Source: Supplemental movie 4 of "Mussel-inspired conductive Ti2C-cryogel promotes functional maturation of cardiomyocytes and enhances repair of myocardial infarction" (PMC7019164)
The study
The authors build engineered cardiac patches by seeding neonatal rat heart muscle cells (cardiomyocytes) into a porous, elastic cryogel made of methacrylated gelatin, PEGDA and a dopamine-based cross-linker, with or without conductive Ti2C (MXene) particles. They test the patches in culture and on the hearts of rats with myocardial infarction.

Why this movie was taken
It is part of the in vitro description of how the seeded patches behave. It shows one patch with the highest Ti2C content (Ti2C-8-cryogel, 8 mg/ml) on day 7 of culture, as seen by naked eye rather than under a microscope. Single view, ordinary colour video, no fluorescent marker: a dark block in a clear round dish with pinkish liquid; bright patches on the liquid and block look like reflected light. No control patch is shown. No clock or scale bar is visible; the playback speed relative to real time and the size of this patch are not stated.

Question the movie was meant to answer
Does a cell-seeded patch show any movement or shape change visible without a microscope, and if so, what is its pattern over time and across the patch?

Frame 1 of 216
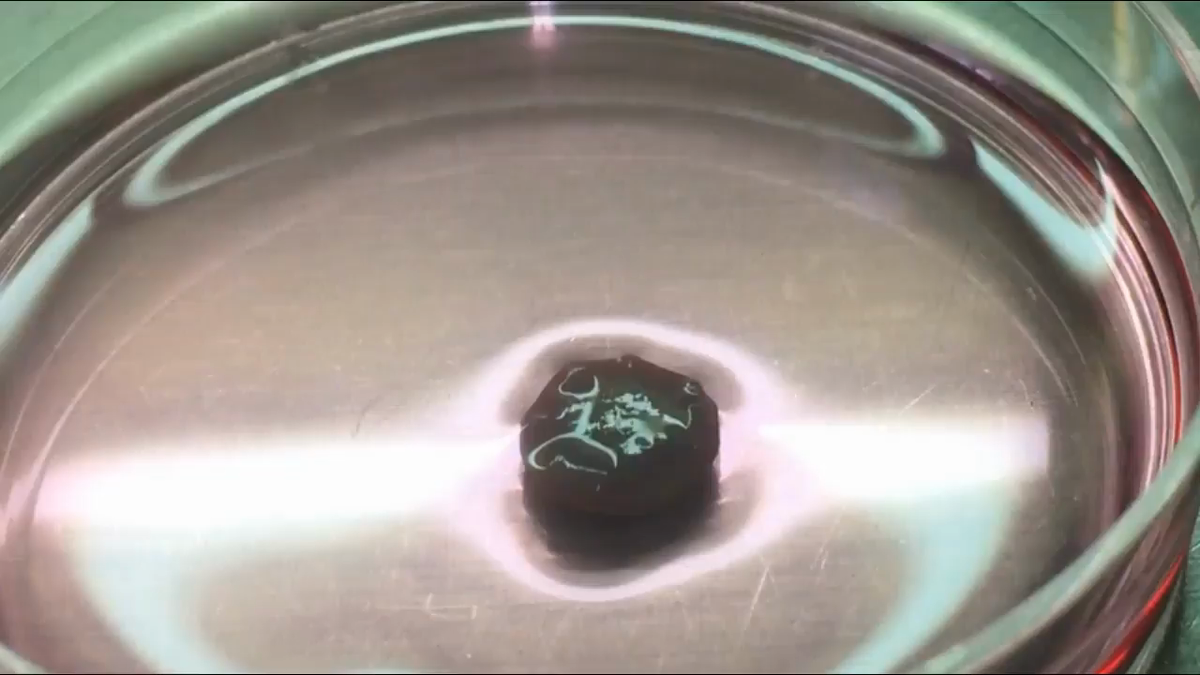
The patch is a small piece of engineered heart muscle: neonatal rat cardiomyocytes that have spent seven days in the pores of an elastic gelatin-based cryogel loaded with conductive Ti2C. Neonatal cardiomyocytes in culture commonly beat without outside pacing. Cells that depolarise spontaneously fire action potentials, calcium enters and triggers further release from the sarcoplasmic reticulum, and actin-myosin sarcomeres shorten until calcium is pumped away. Gap junctions carry the excitation from cell to cell, and in other conductive scaffolds the material is thought to help link separated cell groups. One cell's twitch is far too small to see by eye, so visible movement of the whole block would need many cells to pull nearly together and the walls of the gel to yield and then spring back.

Here the patch sits as an intact, free-standing dark block, its darkness probably coming from Ti2C and the dopamine-based cross-linker, which hide the cells. Its wet top and the liquid curving up around its sides reflect light, so slight tilting or shortening could shift these highlights, though so could a disturbed dish. One frame cannot show whether the muscle is relaxed, contracted or quiet; repeated, reversible deformation against a still dish would be the telling sign.

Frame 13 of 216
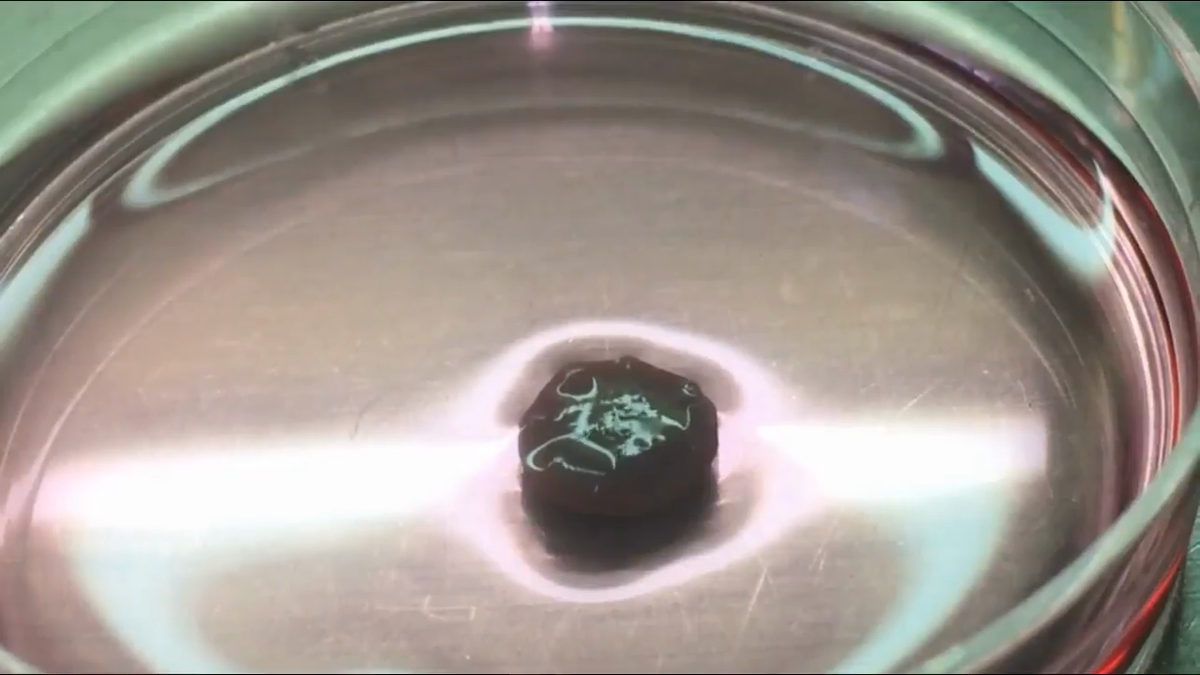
The patch's upper face already goes through one full flex and return in these twelve frames, as expected if its cardiomyocytes contract together, bend the elastic pore walls and then let them recoil. At frame 1 the front reflection is a separate arch with its rim toward the viewer. By frame 7 the rim has moved back to join the streak behind it, it stays there through about frame 10, and by frame 12 the arch has returned. The central glare changes with it. The whole view drifts slightly, as from a hand-held camera, but the face changes relative to the dish as well.

The reflected rim travels only about one percent of the block's width, while the outline holds, so a wet, shiny surface is probably magnifying a very slight bend. The cycle takes roughly 11 to 12 frames, under half a second if playback is near real time, which would suit spontaneously firing neonatal rat cells. One cycle cannot establish rhythm, nor show whether the arch or the joined shape is the contracted one; moving liquid could also do this.

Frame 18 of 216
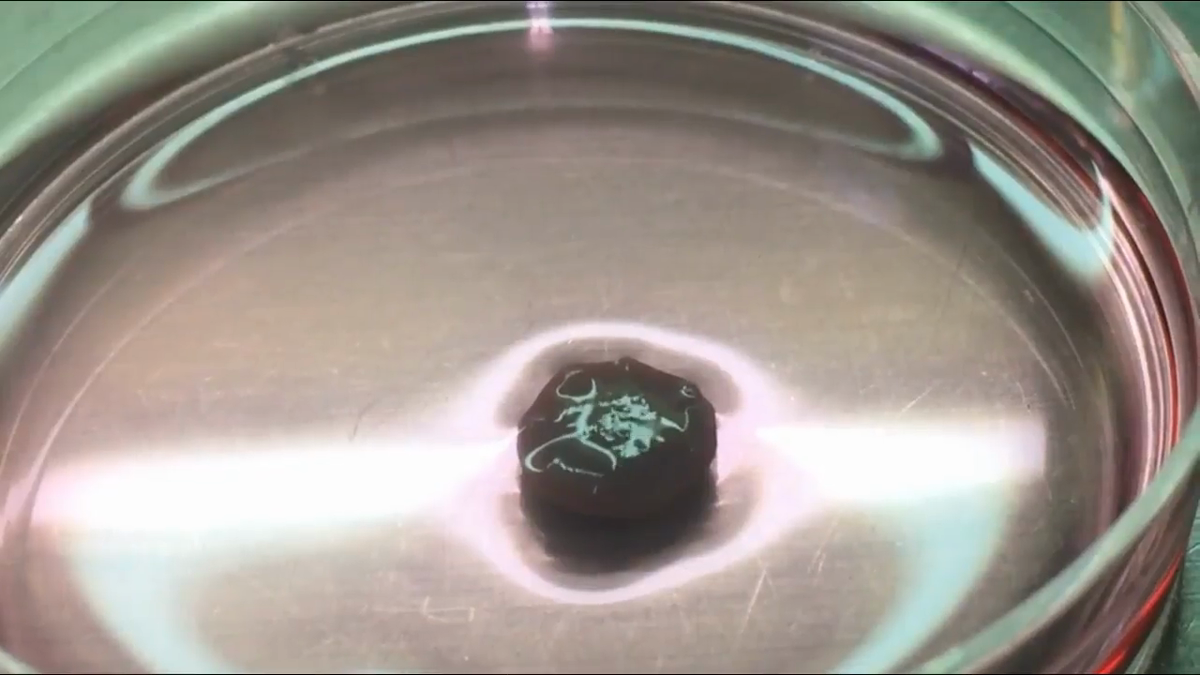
The patch leaves the arched shape and enters the joined one, so its muscle has moved into the other half of the cycle seen in the first twelve frames. The front reflection stays a separate arch to about frame 16. By frames 17 to 18 its rim has shifted back to the streak behind it and the central glare has filled in. The block's outline does not visibly shorten, and the small sideways displacement is shared by the dish, so it is camera movement.

This is the second time the rim has gone back, about ten frames after the first, which favours repeated contraction over one-way drainage. If the arch is the contracted shape, calcium is now being pumped back into its stores and the gel is recoiling; if the joined shape is, a new pull has begun. Speed cannot decide between them, because the picture renews its fine detail only about every fifth frame, so a smooth movement can look like a sudden jump. How well cells are coupled across the patch is still open.

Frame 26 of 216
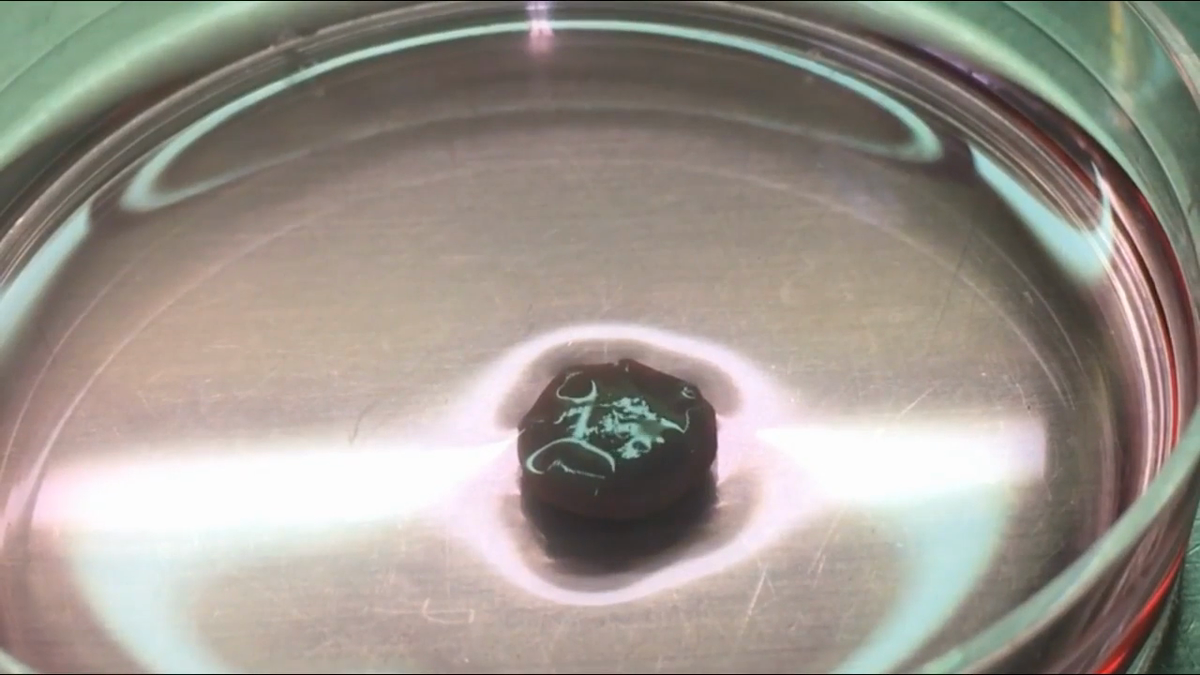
The patch's upper face flexes again and returns to the arched shape, a third appearance that strengthens the case for beating muscle. The front reflection is still joined to the streak behind it through about frame 21. By frames 23 to 24 it has opened into a separate arch and the central glare has broken up, and both persist at frame 26. The whole view slides steadily by a small amount as the camera moves, but the reflections also shift relative to the dish floor, so the change belongs to the patch or its liquid film.

The arch was centred near frames 2 and 13 and is now near 25, so the intervals are about 11 to 12 frames. Cardiomyocytes that fire spontaneously would give such spacing, each calcium release making the sarcomeres pull on the pore walls before recoil restores them. The patch's width barely alters, so any shortening is far smaller than the glints suggest. Rhythmic liquid movement could look the same, and whether the pull is synchronous across the patch is unclear.

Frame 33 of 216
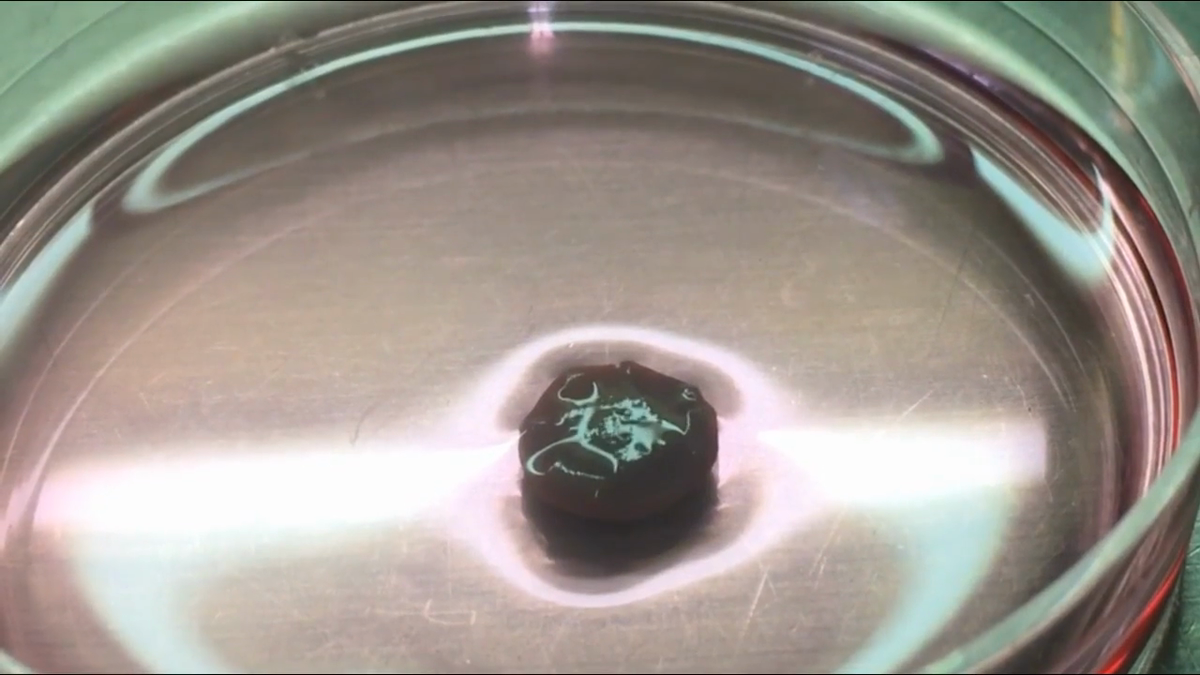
The patch's upper face swings back to the joined shape it held near frames 9 and 20, completing another cycle of flexing and recoil. The rim of the front reflection moves back to the streak behind it by frame 28 and the central glare gathers into a fuller patch. This holds through about frame 32, and at frame 33 the rim is starting forward again. The block's outline and the liquid around its base barely alter.

This is a return to an earlier shape, so a second, separate cell group is not needed to explain it. Repeated excitation would do: calcium rises and cross-bridges form across many cells, then calcium is pumped back into the sarcoplasmic reticulum and the stretched pore walls recoil. The two shapes last about equally long, roughly half the cycle each, so duration does not tell which is contracted. Rhythmic movement of liquid over a passive gel remains the main alternative.

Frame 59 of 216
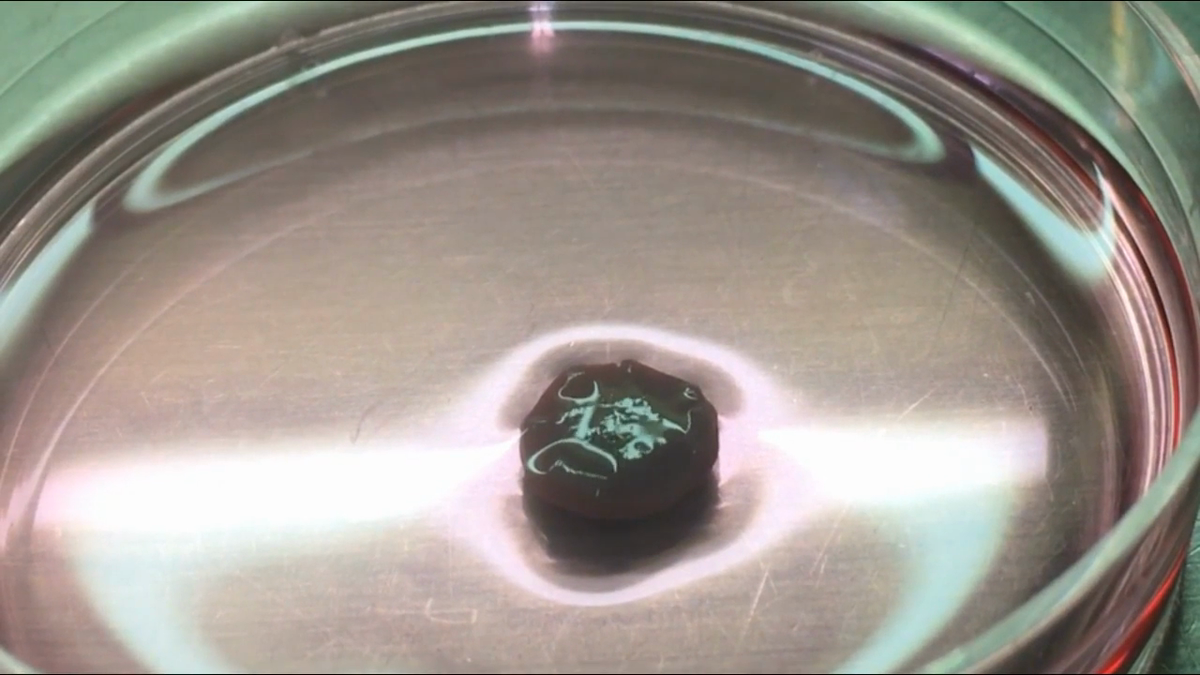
The patch keeps beating through this stretch, its upper face flexing about twice more before it reaches the arched shape again at frame 59. The front reflection is a separate arch near frames 35 to 38, joined to the streak near 40 to 44, arched near 46 to 50, joined near 52 to 56 and arched again from frame 58. The central glare opens and fills with it. The spacing stays near 11 to 12 frames, as in the opening frames.

So even a spacing is what spontaneously firing cardiomyocytes produce when one pacing group captures its neighbours through gap junctions. If the movie plays at 25 to 30 frames per second in real time, the rate would be about 130 to 155 beats per minute; cultured neonatal rat cardiomyocytes beat near 129 per minute in another study (PMC3440323). The view drifts upward and back during these frames, but not with this rhythm, so camera movement does not explain it. Rocking liquid is less likely but not excluded.

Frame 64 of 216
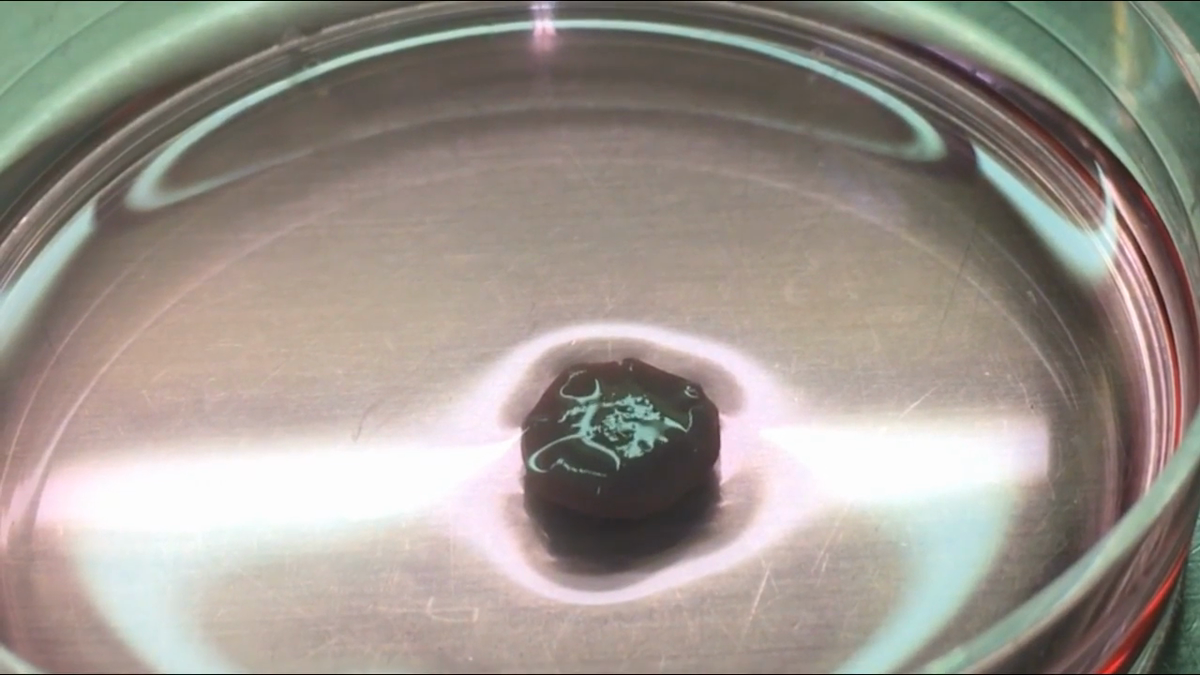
The patch's upper face passes from the arched to the joined shape, the next half-cycle on the timing already set. The front reflection is still a separate arch at frames 60 to 62. By frames 63 to 64 its rim has moved back to meet the streak and the central glare has filled its dark gap. The bright reflections on the liquid near the dish rim show no matching change, which weakens the idea that the whole dish of liquid is rocking.

This is the sixth passage into the joined shape, after those near frames 7, 17, 28, 40 and 52, so its spacing of 11 to 12 frames now spans the movie so far. Repeated, even cycles point to cardiomyocytes driven by a regular pacing group. The switch looks abrupt, but it coincides with one of the picture's refreshes, so its speed does not reveal whether muscle is pulling or the gel is recoiling. The outline barely moves, so shortening of the whole block is not shown.

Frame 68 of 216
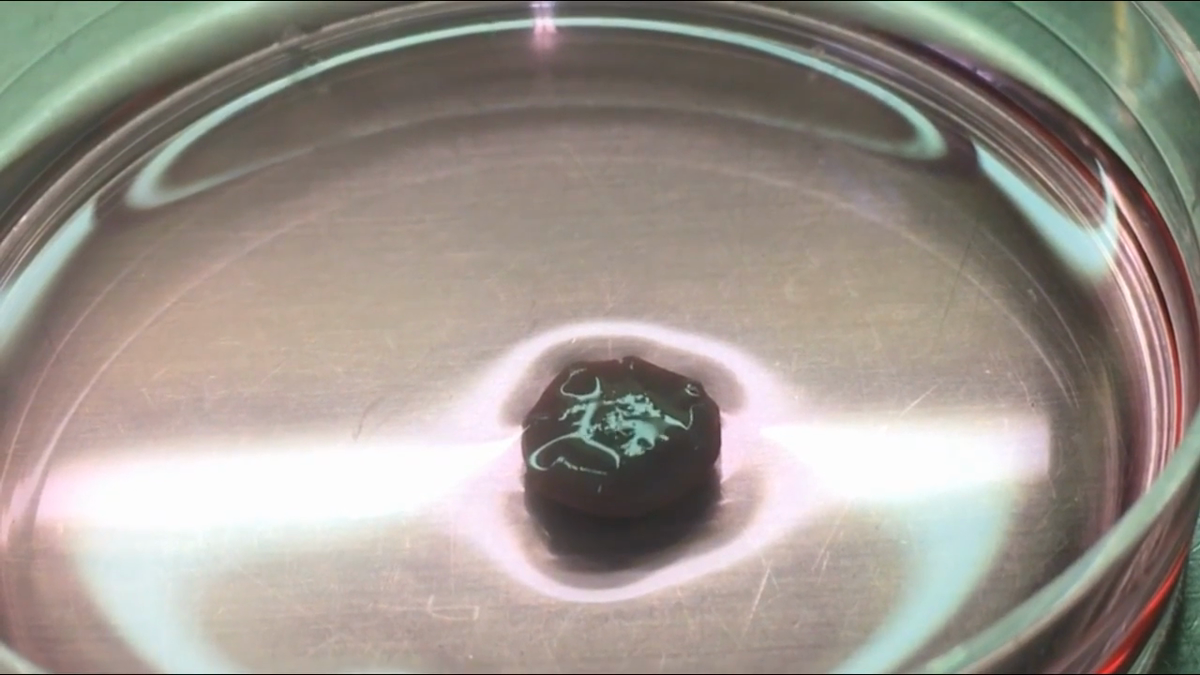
The patch holds the joined shape through about frame 67 and starts to leave it at frame 68, so its muscle is turning into the next half of the cycle. The rim of the front reflection begins to move away from the streak and the central glare breaks up around its dark gap. The block's outline and the liquid around its base change too little to see.

The joined shape has lasted about five frames, like earlier ones. A hold of this length, near a fifth of a second if playback is near real time, could be sustained cross-bridge tension or the resting interval between two pulls. The front and the centre turn at the same time, which fits cells excited nearly together, although one local pull tilting the entire wet face could also do it.

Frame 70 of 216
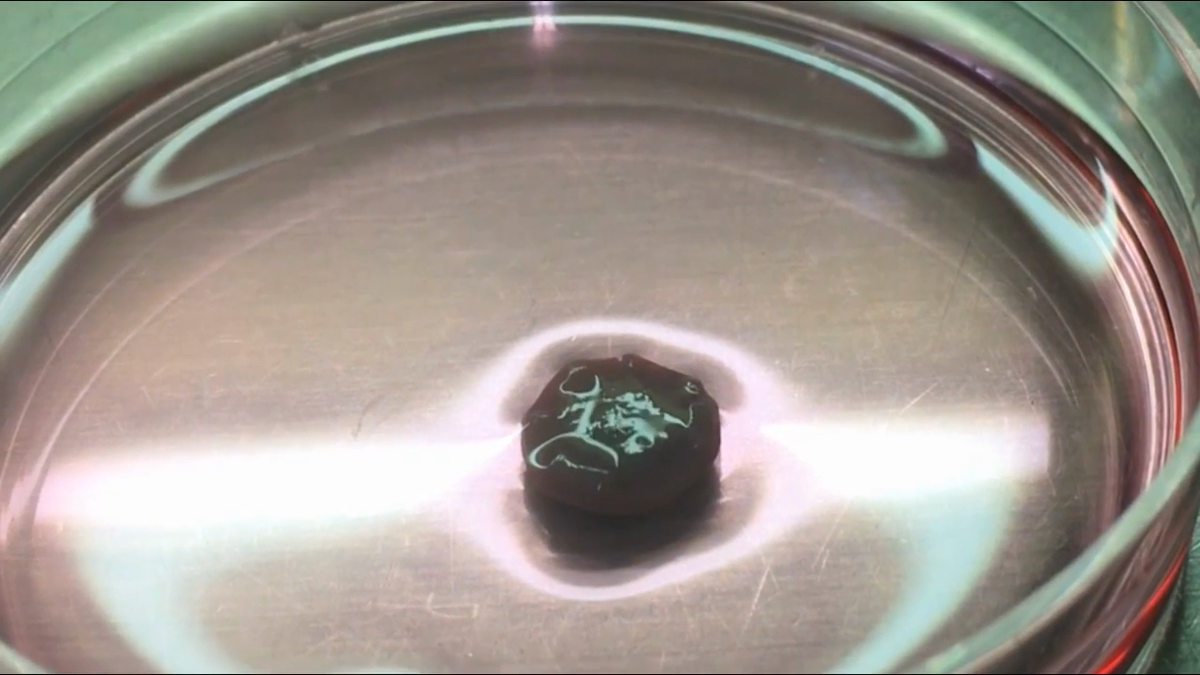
The patch's upper face completes its swing into the arched shape, as the rhythm so far predicts. By frames 69 to 70 the front reflection has rounded into a separate arch, its junction with the streak has narrowed and the dark gap in the central glare is clear. The small vertical slide of the whole scene is shared by the dish, so it is camera movement and not the block sinking.

The swing has taken about three frames since frame 67, no slower than the opposite swing near frame 63. The two directions therefore look alike, and their speeds give no sign of which is the quick pull and which the slower recoil. In heart muscle, force usually rises faster than it falls, but the coarse refresh of this picture would hide such a difference.

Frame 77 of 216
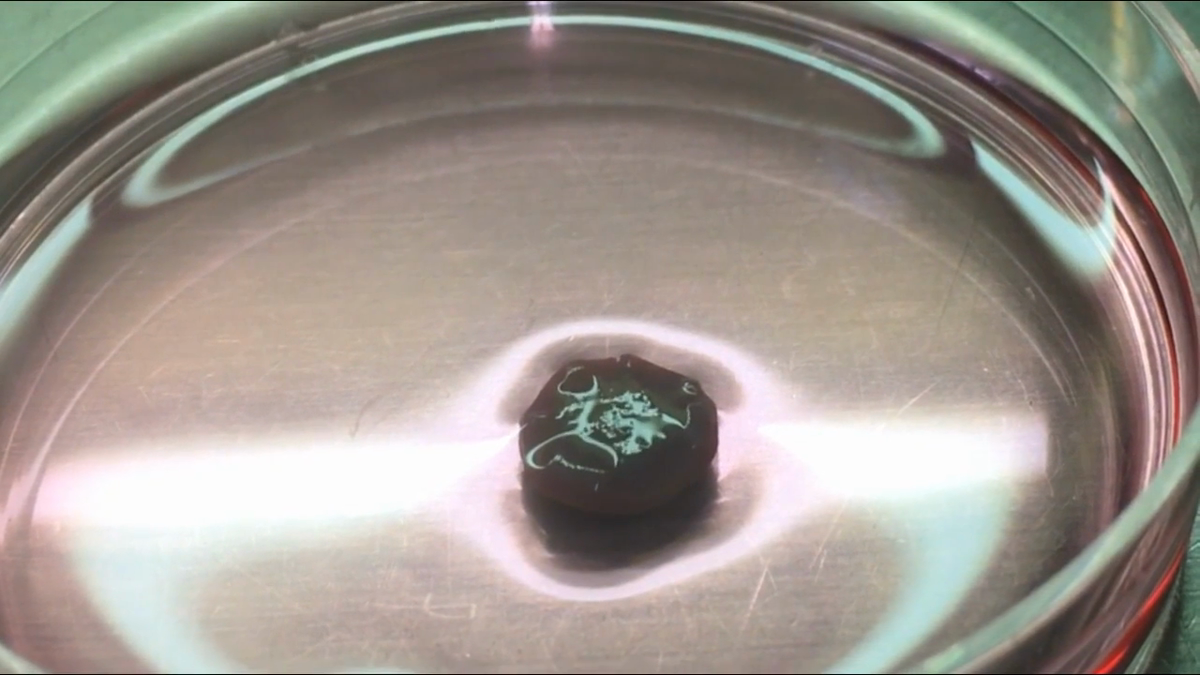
The patch recoils, or pulls, from the arched back to the joined shape, finishing another cycle. The front reflection is a full arch through frame 72. From about frame 74 its rim lies back against the streak, furthest at frame 77. The central glare fills in over the same frames. The whole view, dish included, also shifts by a hair, so the block's tiny sideways displacement is not contraction.

Front and centre still change within a frame or so of each other, as expected if excitation reaches both almost together through gap junctions, or if one strong region tilts the entire face. The glints of the centre do not all move by the same amount, probably because the surface is rough and pore-wall stiffness varies locally. The repeat of the same cycle argues against liquid settling once and for all.

